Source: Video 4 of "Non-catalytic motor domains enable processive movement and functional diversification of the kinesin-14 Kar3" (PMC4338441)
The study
Kar3 has a catalytic head and pairs with Cik1 or Vik1, partners whose head-like domain can bind microtubules but cannot bind or hydrolyse ATP. The authors purify full-length and engineered motors from yeast and watch them by TIRF microscopy on surface-immobilised microtubules, asking what each part of the heterodimer contributes.

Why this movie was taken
It is the wild-type reference for comparison with motors carrying truncated Cik1, filmed at a higher frame rate than the study's usual 3 s interval. This is a purified in vitro assay, with no cells. The bright spots are Cik1–Kar3 labelled with the red dye TMR through a HaloTag on Kar3; spot brightness reflects the amount of labelled motor. The microtubules are taxol-stabilised and made from pig tubulin; only the motor channel is shown, so they are not visible. ATP is 5 mM. Single panel, greyscale; the number at upper left is the frame number, not time. 200 frames, 273 ms apart, about 54 s in total. Scale bar 3 µm.

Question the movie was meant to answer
How do wild-type Cik1–Kar3 motors behave on microtubules over time when ATP is present?

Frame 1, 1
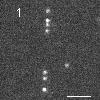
Cik1–Kar3 is a minus-end-directed kinesin-14 with only one ATPase. Kar3's head hydrolyses ATP, while the head-like domain of Cik1, joined to it through a coiled coil, can grip the microtubule but cannot use nucleotide. Conventional processive kinesins stay attached by alternating two catalytic heads, so the puzzle is how this lopsided pair avoids falling off at each cycle. Probably Cik1 holds the track while Kar3 releases and rebinds. The experiment tests whether the wild-type motor takes sustained directional runs, diffuses, or lets go quickly, and so sets the standard for truncated Cik1. Taxol keeps the track from shortening, so movement should reflect the motor rather than a receding microtubule end.

With 5 mM ATP, motors are already bound: seven clear spots line up along a nearly straight path about 10 µm long, which marks an unseen microtubule or perhaps two laid end to end. An eighth lies off this path, on another microtubule or stuck to the glass. Because each heterodimer has one Kar3 HaloTag, the brighter spots probably hold several motors, either clustered or too close to resolve. One frame cannot show whether they are walking or which end is minus; shared direction in later frames would reveal both.

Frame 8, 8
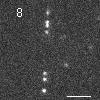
Cik1–Kar3 is probably already walking. Over 1.9 s all seven motor spots on the path shift the same way, toward the end with the trio, by roughly 0.1–0.2 µm, or about 60–120 nm/s. The off-path spot barely moves, which argues against stage drift. The brighter motor of the close pair closes on the one ahead until their images nearly merge, so the spots do not keep fixed spacing as they would on a sliding microtubule.

If this is Kar3's known minus-end-directed motion, the minus end lies beyond the trio, and both groups are on one microtubule or on two with the same polarity. Diffusion would scatter the spots both ways, though displacements this small need a longer look.

None of the seven lets go. At 5 mM ATP, Kar3's head should cycle many times in this interval, so something must hold the motor on between cycles. Cik1's non-catalytic head is the likely candidate, but within brighter spots several motors could share that job.

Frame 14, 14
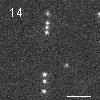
Cik1–Kar3 keeps walking, and each motor spot sets its own pace. Over another 1.6 s all seven spots on the path advance the same way again, averaging roughly 90 nm/s, while the off-path spot stays put. Two rounds of shared direction make diffusion unlikely.

The pair that nearly merged comes apart: the front motor moves on at about 135 nm/s and the one behind makes about 80, so their encounter produced no lasting cluster. The leader of that group is slow, at about 45 nm/s, and the front motor of the pair gains on it. In the trio, the middle motor is also fast (about 130 nm/s), drawing away from the one behind and gaining on the one ahead. These differences are larger than the localisation error, so they probably reflect irregular stepping or brief pauses.

No motor on the path detaches in about 3.5 s. A new bright spot appears at the field's edge and persists, probably a motor on another microtubule that bound or walked in from outside; fainter, fleeting spots may be motors passing near the glass without binding.

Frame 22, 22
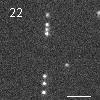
Cik1–Kar3 keeps up a steady one-way walk. All seven motor spots on the path advance again, by about 0.13–0.26 µm in 2.2 s, averaging near 85 nm/s, while the off-path spot holds still. If each productive step covers one tubulin dimer (8 nm), that is roughly ten steps per second.

The bright motor at the field's edge moves the opposite way, by about 0.15 µm in the same time. It is probably walking on a second microtubule of opposite polarity. No drift of the stage could carry motors both ways at once, so each track's own direction is steering its motors.

The leading motor of the group of four was slow rather than stuck: it moves on at about 60 nm/s. The front motor of the former pair runs at about twice that, closing the gap to roughly 0.5 µm while leaving its partner behind. Such a gap is much larger than a motor, so the speed differences probably reflect variable stepping rather than blocking by a neighbour.

After nearly 6 s, still none of the seven has let go, consistent with Cik1 helping Kar3 hold on, though this movie alone cannot assign that role.

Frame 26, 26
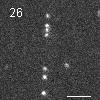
Cik1–Kar3 probably shows both turnover and walking here. The middle motor of the trio vanishes within one 273 ms step, after at least 6 s on the path. Detachment is likely, though bleaching of TMR would look the same if the spot carried only one active dye. In that step a motor appears about 1 µm behind the trio's rear motor and stays, probably a fresh binding from solution. The same motor could have released and rebound, since free diffusion is fast enough, but a 2 µm backward slide past its neighbour is unlikely.

The new arrival advances about 0.1 µm in 0.8 s in the shared direction, so it seems to join the walk at once.

The six remaining motors average about 90 nm/s, still consistent with the earlier pace. The once-slow leader of the group of four now outpaces the motor behind it, reopening their gap to about 0.65 µm. Speed thus varies within one run, favouring irregular stepping over permanently slow motors.

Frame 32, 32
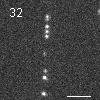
Cik1–Kar3 keeps walking while some spots come and go. The six longer-bound motors and the newer arrival all advance the same way, averaging about 90 nm/s over 1.6 s. The newer arrival moves fastest, about 0.3 µm, narrowing its gap to the motor ahead to roughly 0.8 µm. Its longer track confirms that it joined the directed walk.

Between the two front motors a spot appears for only two frames, about 0.25 µm ahead of where the motor lost earlier would be had it kept its pace. Return of that motor after TMR blinking would need a speed-up to roughly 250 nm/s, so a brief new contact is more likely.

The stationary off-path spot vanishes in one step after about 8.5 s, through release or bleaching. A dim spot persists for two frames between the groups, and another appears just ahead of the rearmost motor in this frame only. Both are probably motors landing from solution, but whether they engage must wait. The motor at the field's edge continues the opposite way on its own track.

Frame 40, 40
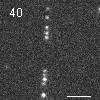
Cik1–Kar3 motors now sort into brief visitors and bound walkers. The two candidate landings from the last note, ahead of the rearmost motor and between the groups, are both gone within about 0.8 s. The one between the groups was seen for four frames and shifted about 0.15 µm forward, so it may have taken a very short run. By contrast, the six long-bound motors have stayed on for about 11 s and all advance again, averaging near 75 nm/s over 2.2 s.

The newer arrival is the fast exception, covering about 0.45 µm (roughly 210 nm/s) and cutting its gap to the motor ahead to about 0.5 µm. Why is unclear; perhaps pace differs between molecules or with motor number, since this spot is dimmer than the one it is catching. Another motor appears in its wake late in the interval, as the arrival itself dims.

A dim motor also joins about 0.5 µm ahead of the bright one and advances at about 65 nm/s from its first second, so it engaged on landing. It sits behind where the lost motor should be by now, favouring new binding over blinking. Intermittent dim spots behind the rearmost motor may be repeated short landings.

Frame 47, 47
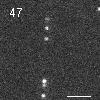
Cik1–Kar3 runs are long but finite. One of the six long-bound motors, the front member of the former close pair, dims and disappears after nearly 12 s on the path, still about 0.5 µm behind the leader. It fades in place, so release or TMR bleaching fits better than merging with the leader. The other five stay on and advance the same way, averaging about 80 nm/s over 1.9 s.

The fast newer arrival and the motor in its wake vanish together within one step. Even at 210 nm/s the newer arrival could not have covered the 0.5 µm to the bright motor ahead in that time, so it probably released or bleached; its run lasted nearly 5 s.

The dim motor ahead of the bright one speeds up to about 110 nm/s, and the bright motor behind it to about 130 nm/s. The front-most motor slows to about 45 nm/s. Neighbours sharing one track and one ATP supply thus change pace in opposite senses, which points to stepping variation within each motor spot.

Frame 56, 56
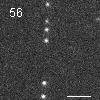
Cik1–Kar3 is still walking with little sign of tiring: the five long-bound motors, now on the track for about 15 s, all advance the same way, averaging near 85 nm/s over 2.5 s. The rearmost is now the fastest of them (about 125 nm/s), while the front-most moves on at about 40 nm/s. That favours a slow phase over a halt at the microtubule's end.

The dim motor ahead of the bright one disappears at once. The bright motor is still far short of its position, so it probably released or bleached rather than being overtaken. The motor on the oppositely directed track at the field's edge is also lost, after about 12 s of walking or pausing in view.

A new motor appears abruptly about 2.1 µm behind the rearmost and about 0.3 µm inside the field, too far in to have walked there within one frame, so it probably landed from solution. It advances about 0.2 µm in 1.6 s, joining the walk and showing that the track extends at least that far back. Binding can thus lead directly into a run, although which Cik1 or Kar3 contact comes first is not visible here.

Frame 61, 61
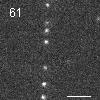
A new Cik1–Kar3 motor probably lands on the stretch of track between the two groups while the established walkers continue. It appears faintly, brightens over the next frame and persists for three frames, roughly 2 µm behind the bright motor. No walker could have covered the approximately 3 µm from the group behind in that time. Its apparent advance is still too small to separate from localisation error, so whether it has engaged is open. Its position on the line joining the groups, like the earlier dim visitors there, favours one continuous microtubule.

The five long-bound motors, now on for over 16 s, all advance again, averaging about 90 nm/s over 1.4 s. A faint off-path spot does not share this shift, arguing against drift. The rearmost long-bound motor makes about 100 nm/s, as do the bright motor and the third, so the pace has evened out. Its signal is weak and flickering, so motor loss or bleaching cannot be inferred yet. The recent arrival behind it stays on at about 60 nm/s, extending its run.

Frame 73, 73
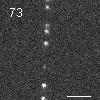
Cik1–Kar3 stays processive, but the pace has become uneven. The five long-bound motors, now on the track for nearly 20 s, all move forward again without a loss in 3.3 s, averaging only about 55 nm/s. The front four manage roughly 40–50 nm/s, while the rearmost keeps near 95 nm/s, narrowing its gap to the motor ahead from about 0.9 to 0.75 µm. The recent arrival behind it makes about 80 nm/s and has now run for over 6 s. Because neighbours on the same track still walk briskly, failing ATP supply is an unlikely cause; variable stepping, or differences between molecules or clusters, is more plausible.

The motor that landed between the groups is gone within about 0.5 s, so it did not engage. A dimmer one appears later, slightly behind that site, probably a fresh landing. Another emerges at the field's edge behind the recent arrival, either walking in or binding there.

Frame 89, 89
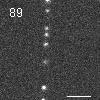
Cik1–Kar3 remains strongly processive: all five long-bound motors are still on the track after about 24 s. The four whose positions can still be measured average about 65 nm/s over 4.4 s. The front-most is now being cut off by the field edge, so its coming loss from view will not mean release.

Pace still differs between motors sharing the same ATP. The rear two advance at about 85–90 nm/s and hold a gap of roughly 0.75 µm, so the rearmost has stopped catching up. The motor ahead of them, once among the faster, makes only about 25 nm/s, and their gap to it shrinks from about 1.5 to 1.2 µm. That favours a motor changing speed within a run over blocking by neighbours.

The dim motor between the groups does engage: it moves forward by roughly 0.4 µm in about 2.5 s before fading out, one of the fastest runs so far. Another spot appears there in this frame only, so whether it engages is unknown. The recent arrival keeps up about 95 nm/s, its run now exceeding 10 s. Behind it, the motor at the edge brightens, probably as it walks into view.

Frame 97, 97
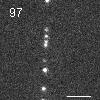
Cik1–Kar3 motors keep landing on the track while the established walkers carry on. One binds about 0.45 µm behind the third long-bound motor and stays for the rest of the interval, about 0.8 s. That neighbour does not dim, which favours a landing over a cluster splitting.

In the final frame a bright spot appears abruptly between the two groups, about 2.3 µm behind the front group's bright motor. No walker could have reached that point so fast, so it came from solution. Its brightness suggests several labelled motors together, but a single frame cannot tell binding from a close pass near the glass.

The dim visitor seen between the groups at the last clock is gone within one step. A later one appears slightly behind its site, so it is not the same motor blinking while walking forward.

The recent arrival at the rear vanishes after about 12 s, through release or bleaching. All five long-bound motors remain, now past 26 s; the four measurable ones average about 85 nm/s, the third again slowest at about 60.

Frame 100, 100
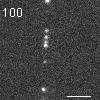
A bright cluster of Cik1–Kar3 fails to engage: the spot between the two groups is present for a single frame and gone in the next, so its contact lasted about half a second at most. Several dyes are unlikely to bleach at once, so the cluster probably let go as a unit or merely passed close to the glass.

The dim motor near it behaves differently. It stays on and advances about 0.1 µm in 0.8 s in the shared direction, so it has probably begun to walk. Having more motors in a spot evidently does not guarantee engagement.

The rear two long-bound motors cover about 0.07–0.08 µm, and the slow third and the recent arrival just behind it about 0.05 µm each. The rear pair may be closing in, although differences this small over 0.8 s are within localisation error. The front-most motor fades at the field edge, as expected if it is walking out, so this does not count as release.

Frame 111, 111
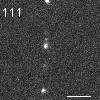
Cik1–Kar3 is catching up with slower motors while its signal at the rear weakens. The recent arrival, at about 105 nm/s, closes on the slow third long-bound motor (about 55 nm/s) from about 0.45 µm until the two form one blended spot, probably overlap rather than fusion. The motor behind them advances about 115 nm/s and dims sharply at the end, yet stays on the track. The rearmost fades almost completely in the same two frames, at nearly 30 s, still behind its neighbour, so merging does not explain it. The spots ahead of them and at the rear edge stay bright, so the whole field has not lost focus. Two simultaneous losses of motors would be a coincidence; TMR flicker or a local change in the track's height above the glass is as likely.

The dim motor between the groups confirms its engagement, covering about 0.45 µm in 3 s (roughly 160 nm/s), whereas the bright front motor makes only about 45 nm/s. Perhaps smaller assemblies move faster, but two examples cannot show that.

The bright motor at the rear edge is almost at a standstill over these 3 s.

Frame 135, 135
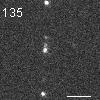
Cik1–Kar3 can stay on the track for tens of seconds: the rearmost long-bound motor, almost invisible at the last clock, reappears and keeps walking. It and the dim motor ahead fade and recover at about the same times, while the brighter spots stay steady. Their weak signal therefore probably reflects TMR flicker or a local change near the glass, and not stepwise loss of motors. Both continue along their expected paths, now at almost 37 s, covering about 0.6 and 0.7 µm in 6.6 s (roughly 95 and 105 nm/s).

The third motor and recent arrival remain one unresolved spot, nearly as bright as the two together were apart, so both are probably still present. It makes about 70 nm/s, three times the third motor's pace when it was slowest. The front group's bright motor matches it at about 70 nm/s.

The dim walker between the groups advances further, with another dim motor briefly about 0.5 µm ahead of it, then both vanish within about a second, through release or bleaching. Its run lasted nearly 6 s. The rear-edge motor has moved into view at only about 35 nm/s, so it is slow rather than stuck.

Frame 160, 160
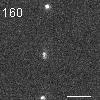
The bright Cik1–Kar3 spot in the middle loosens along the track as it walks. It stays compact until about 40 s, then dims and lengthens, ending with two weak peaks roughly 0.4 µm apart. That fits two separately bound motors, the third and the recent arrival, whose images had overlapped, although weak peaks in a dimming spot are not yet proof. Loss of some dyes or motors may explain the dimming. Overall it averages about 100 nm/s over 6.8 s, faster than when it was bright.

The rearmost long-bound motor is lost at around 40 s. Its neighbour was too far ahead to reach, so it probably released or bleached, though it has faded and recovered before. That neighbour advances at about 110 nm/s, then is barely detectable.

The rear-edge motor lurches forward by about 0.25 µm in just over a second at the start, then settles to about 50 nm/s: a burst and a slow phase within one run. The front group's bright motor, which shows no such jump, makes about 65 nm/s after more than 43 s on the track. A further motor glimpsed at the edge behind them does not persist in view.

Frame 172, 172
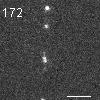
A new Cik1–Kar3 motor lands and goes straight into a run. It appears about 2.2 µm ahead of the rear-edge motor, too far for that one to have walked, so it probably bound from solution. It brightens over the first second, through better focus or added motors, then advances steadily to cover about 0.2 µm in 2.7 s (roughly 70 nm/s). The rear-edge motor makes much the same pace, about 65 nm/s.

The middle spot moves faster, at about 150 nm/s. Its two peaks stay within about 0.4 µm and briefly look like one, so whatever it holds travels together and has not pulled apart. It is dimmer than when it crawled at 20–70 nm/s, which may mean that fewer motors now share the load, though the link is only suggestive. The dim motor behind it becomes visible again and advances, so it had not been lost. A faint spot about 1 µm ahead of the middle spot could be a new landing.

The front group's bright motor, bound for nearly 47 s, is walking out of view, so its disappearance will not mean release.

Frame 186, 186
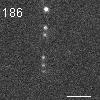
Cik1–Kar3 recruits another motor into the walk as the crowded middle group loosens. A dim motor lands about 0.85 µm ahead of the earlier arrival, too far for that one to have reached, and advances roughly 0.15 µm over 1.9 s (about 80 nm/s). Over the full 3.8 s, the earlier arrival makes about 60 nm/s and the rear-edge motor only about 40 nm/s. The dimmest of the three is thus the fastest.

In the middle, three peaks show along the track. The front one moves steadily at about 165 nm/s. The trailing one brightens sharply for about a second, perhaps because another motor lands there, and at one point its signal lies about 0.3 µm further back, so I cannot assume it is a single motor throughout. The peak between them travels about 0.4 µm behind the front one until it is lost, through release or bleaching, leaving a 1 µm gap that need not mean a cluster split. The earlier faint spot ahead vanishes; a later one appears close to its site, probably a new landing.

The front group's bright motor walks out of view after about 48 s, with no release seen.

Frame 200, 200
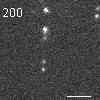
Cik1–Kar3 ends the movie as it began, walking one way. All five persistent motor spots on the path advance over 3.8 s, from about 20–30 nm/s for the rear-edge motor to 130–140 nm/s for the middle pair. The pair keeps its gap near 1 µm, and its trailing member's steady advance makes it a genuine walker. The dim recent landing makes about 80 nm/s and draws away from the motor behind. At the field's edge another motor walks the opposite way, as one did early on, so motors on that track again show its own direction.

The slower motor behind the recent landing, now at about 50 nm/s, roughly doubles in brightness within a second and stays bright, probably because more motors landed on it. Signal then bridges the gap ahead of it, leaving a shoulder; either another motor bound there or one is pulling out of the cluster. The faint spot ahead of the middle pair is lost within about 1.5 s.

The wild-type standard is thus sustained, directed but uneven runs, some lasting tens of seconds, alongside brief failed contacts. Kar3's ATPase probably drives the walk while Cik1 helps retain the track, but bright spots may hold several motors, and truncated Cik1 must test that division.

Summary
Cik1–Kar3 walks one way along a track it shares, with only Kar3 able to hydrolyse ATP. Probably Kar3's ATPase drives each step while Cik1's non-catalytic head helps hold the microtubule as Kar3 lets go. Seven motor spots are bound at the start and all move in the same direction, probably toward the minus end. At the field's edge other motors walk the opposite way, at about 70–100 nm/s, on what is probably a second microtubule of opposite polarity, so drift cannot explain the movement. Average pace per interval is roughly 55–100 nm/s, with individual spots between about 10 and 215 nm/s. From about 6 s motors also vanish, through release or TMR bleaching, and others land. Some landings last under 1 s; others become runs of about 2.5–12 s. Five starting spots are still bound at 24 s; one then walks toward the field edge and fades there. The front group's bright spot walks out of view at about 48 s without visible release. Near 30 s two neighbouring dim spots fade and recover together, so fading alone does not show loss. At 54 s five persistent spots are still advancing, at about 20–140 nm/s.

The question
Wild-type Cik1–Kar3 with ATP makes sustained, directed, uneven runs, separated by landings that often fail. The movie answers this clearly at the level of spots: no track moves backward over any 2–3 s window. The front group's bright spot covers about 2.3 µm by clock 111, and clocks 172–200 show later arrivals still walking. In the companion movie with Cik1's globular domain truncated, motors still bind for many seconds but wander both ways with no steady advance. So that domain is needed for directed walking more clearly than for contact with the track. Stationary spots in that companion movie hold their brightness for 54 s, so bleaching of whole spots may be slow and abrupt losses here are more likely releases, though those spots could be aggregates. The movie answers only partly for single molecules, since many spots may hold several heterodimers, which could lengthen runs. It cannot show the track's polarity or dependence on ATP; those need marked microtubules and nucleotide controls.

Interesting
1. Dim spots tend to walk faster. Spots in the dimmer half of the range average about 105 nm/s and the brightest about 60–65. The third motor goes from about 25 nm/s (clocks 73–89) to about 150 once its spot has dimmed (clocks 160–200). Several motors on one spot may drag on each other. The trend is moderate, a few spots break it, and brightness also depends on focus, so confidence is fair at best. Single-dye motors compared with motors joined in known numbers would test it.

2. Landing does not guarantee a run. A bright spot leaves within 0.5 s while a dim neighbour walks (clocks 97–111). Engagement may need a particular first contact, perhaps by Cik1, and not just more motors. How the partner head helps is open: cryo-EM of the related Kar3–Vik1 found only one head on the microtubule, with Vik1 swinging with the stalk in the power stroke rather than staying bound (PMC3544905). Confidence is low, since the bright spot may never have bound. Comparing landing and dwell times for wild-type and truncated Cik1 would help.

3. A walking spot roughly doubles in brightness near the end and stays bright (clocks 186–200). Bound motors might recruit others, though chance overlap or better focus could explain it. Confidence is low. Two-colour motors, with landing rates compared on bare and occupied track, would decide.

